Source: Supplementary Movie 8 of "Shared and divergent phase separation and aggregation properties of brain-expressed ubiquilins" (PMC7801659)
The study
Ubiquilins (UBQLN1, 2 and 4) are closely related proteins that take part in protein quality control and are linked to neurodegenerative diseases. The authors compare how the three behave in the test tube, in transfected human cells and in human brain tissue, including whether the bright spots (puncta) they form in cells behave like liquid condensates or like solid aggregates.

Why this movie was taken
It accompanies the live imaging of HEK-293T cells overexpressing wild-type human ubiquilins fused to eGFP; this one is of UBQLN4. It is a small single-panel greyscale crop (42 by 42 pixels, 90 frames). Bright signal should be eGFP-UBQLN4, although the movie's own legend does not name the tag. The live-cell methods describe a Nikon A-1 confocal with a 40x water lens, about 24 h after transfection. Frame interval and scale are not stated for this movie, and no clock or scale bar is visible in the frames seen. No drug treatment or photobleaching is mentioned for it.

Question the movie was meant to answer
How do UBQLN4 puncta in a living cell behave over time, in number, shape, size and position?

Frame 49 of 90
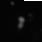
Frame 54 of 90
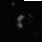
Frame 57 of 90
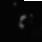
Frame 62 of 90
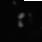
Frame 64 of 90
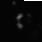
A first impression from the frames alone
One lobe leaves while the other holds its position, and the second follows only after the neck breaks. Seen: read by eye from the contact sheets, the upper lobe moves mostly one way toward the crop's upper edge from about frame 57 to 77, then stalls. The lower lobe shows little net shift along that axis until about frame 70, then moves the same way through about frame 84. The weak neighbour shows no matching run and the edge punctum moves in and out, so stage drift is a poor explanation. This qualifies the summary's statement that no directed movement is evident. Inference: the assembly may have been drawn apart by a force on one lobe while the other was anchored, for example by cytoskeleton, a motor-borne membrane or local flow. The delayed following could be release of the anchor or pull through an unseen link. One event cannot exclude a random walk.

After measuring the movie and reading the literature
Splitting protein droplet: one half creeps, then both
In one filmed split of a UBQLN4 spot, the upper half creeps away first while the lower half stays put, but once the bridge between them has faded both halves begin a larger move the same way at about the same time, so the film does not show a force on one half or the release of the other.

One fission event in one cell can be examined; none of the five other movies opened contains another. No test available can name a force: nothing but the ubiquilin is visible, and the frame interval is unknown.

A two-lobed UBQLN4 assembly draws out, thins at the waist and ends as two spots. The first reader proposed that the upper lobe leaves at about frame 57 while the lower holds, and that the lower follows from about frame 70 after the neck breaks, suggesting a pull on one lobe and an anchor on the other.

Half of this is in the pixels. From frame 49 to 66 the upper lobe moves 2.9 px toward the top edge while the lower shifts 0.7 px the other way. The bridge falls below a tenth of lobe brightness from frame 65. The lower lobe's upward move begins only after that, later than the upper lobe's first creep.

The delay does not hold for the main runs. Both begin at frame 68; the fitted lag is 0 frames (-3 to +3), and the same fit recovers a simulated 13-frame lag. From frame 69 to 79 the lobes move up at 0.57 and 0.38 px per frame and the dim pair drifts the same way at about 0.14. A local displacement of the neighbourhood is my preferred reading, but only at about 45%. Against it, the edge punctum goes the other way, the lobes' steps are nearly uncorrelated (0.24, 0.06), the gap keeps growing, and a one-break fit places the upper lobe's break elsewhere. The onset intervals are probably too narrow, and chance agreement was not formally tested.

Is the upper lobe directed? On the chosen axis, yes by three tests (exponent 1.60, p=0.0014; displacement p=0.023 and at most 0.035). Without choosing the axis, p=0.14, and 0.42 for the lower lobe. A random walk stays open. The lower lobe jitters as much as the upper, which argues against a rigid anchor.

Fused puncta in sister movies round up. This assembly is often lobed, so incomplete coalescence is possible, though it is nearly round in a few frames.

By-product: the white corner block is a clipped 18-px bar, as in four sister movies whose legend says 2.5 um, implying about 0.14 um per pixel and a run of about 1.1 um.

The paper says only that this is an example of fission; Figures 3 and 5 and the supplement text add no motion. Granule division at ER contacts is published. What is left is a correction: one-sided stretch, yes; a long delayed release, no.

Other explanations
1. Unbiased random walks of two separating puncta, about 35%. For: no-axis 2D test p=0.14 and 0.42; lower lobe consistent with diffusion on every test; one event; puncta in four sister movies wander up to 6.3 px in 20 frames. Against: upper-lobe y exponent 1.60 (p=0.0014) and the shared break frame, with the axis chosen after the fact.
2. Force on the upper lobe with the lower anchored, then release or pull through a hidden link (first reader), about 15%. For: one-sided creep in frames 49-66 while the neck thins; the lower lobe's move begins only after the neck fades at 65; a 3-frame lag is within the interval. Against: no long delay between the main runs; the lower lobe's step SD (0.65, 0.58 px) is close to the upper's (0.70, 0.55), so it is not rigidly held. Tests needed (labels, drugs) cannot be run.
3. Two adhering, never coalesced puncta parting, or overlap in depth, rather than liquid fission; about the split itself, compatible with any of the above, about 30% on its own terms. For: lobed or elongated shape in much of frames 1-49. Against: a bridge that thins gradually over frames 49-64, and aspect ratios as low as 1.21-1.27 at frames 7, 31 and 34, near those of fused puncta in sister movies.
4. Stage drift or display artefact, under 5%: edge and weak puncta do not make the same run; summed signal stays within about 5% from frame 49 to 90; no repeated frames.

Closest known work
Nearest: PMC10088059 (opened, passages): ER tubule contacts mark where P-bodies and stress granules divide in live human cells. Same: live fission of a membraneless body, argued to be active. Differs: other granules, ER labelled; the passages read do not describe how daughters move. What is left as new: one track record of an asymmetric UBQLN4 split, without a mechanism.
PMC7801659 (source, opened in passages): the same movie, reported as fission, no motion analysis found.
PMC9106579 (opened, passages): microtubule networks adhere to and may deform stress granules. Differs: no fission or daughter tracks in the passages read.
PMC4628361 (opened, passages): live imaging of eGFP-UBQLN2 aggregates every 2 min, called dynamic. Differs: UBQLN2, no fission in the passages read.
PMC10933299 (opened, passages): UBQLN2 mutants and FRAP; no fission match.
PMC7779554 (abstract only): review of condensate, cytoskeleton and organelle interactions.

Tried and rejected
A late follower: break-point lag is 0 (-3 to +3), and smoothed velocity correlation is a broad plateau over lags 0 to +4 (0.64, 0.58, 0.63; 0.48 at +6), negative by +10 and +12. The plateau does not exclude a lag of a few frames. Rigid co-movement after the split: step correlations 0.24 and 0.06. Tracking the lobes before about frame 49 is unreliable because they overlap; the 0.8 y-step correlation in frames 47-66 may include fit crosstalk and is not used. Weak-spot fits are noisy (amplitude about 5-30 grey levels) and support direction only; some of their x movement with the upper lobe could be crosstalk, though it is visible by eye. Not run: a joint random-walk null for the shared onset. The summed-signal rise in frames 1-40 was not pursued.

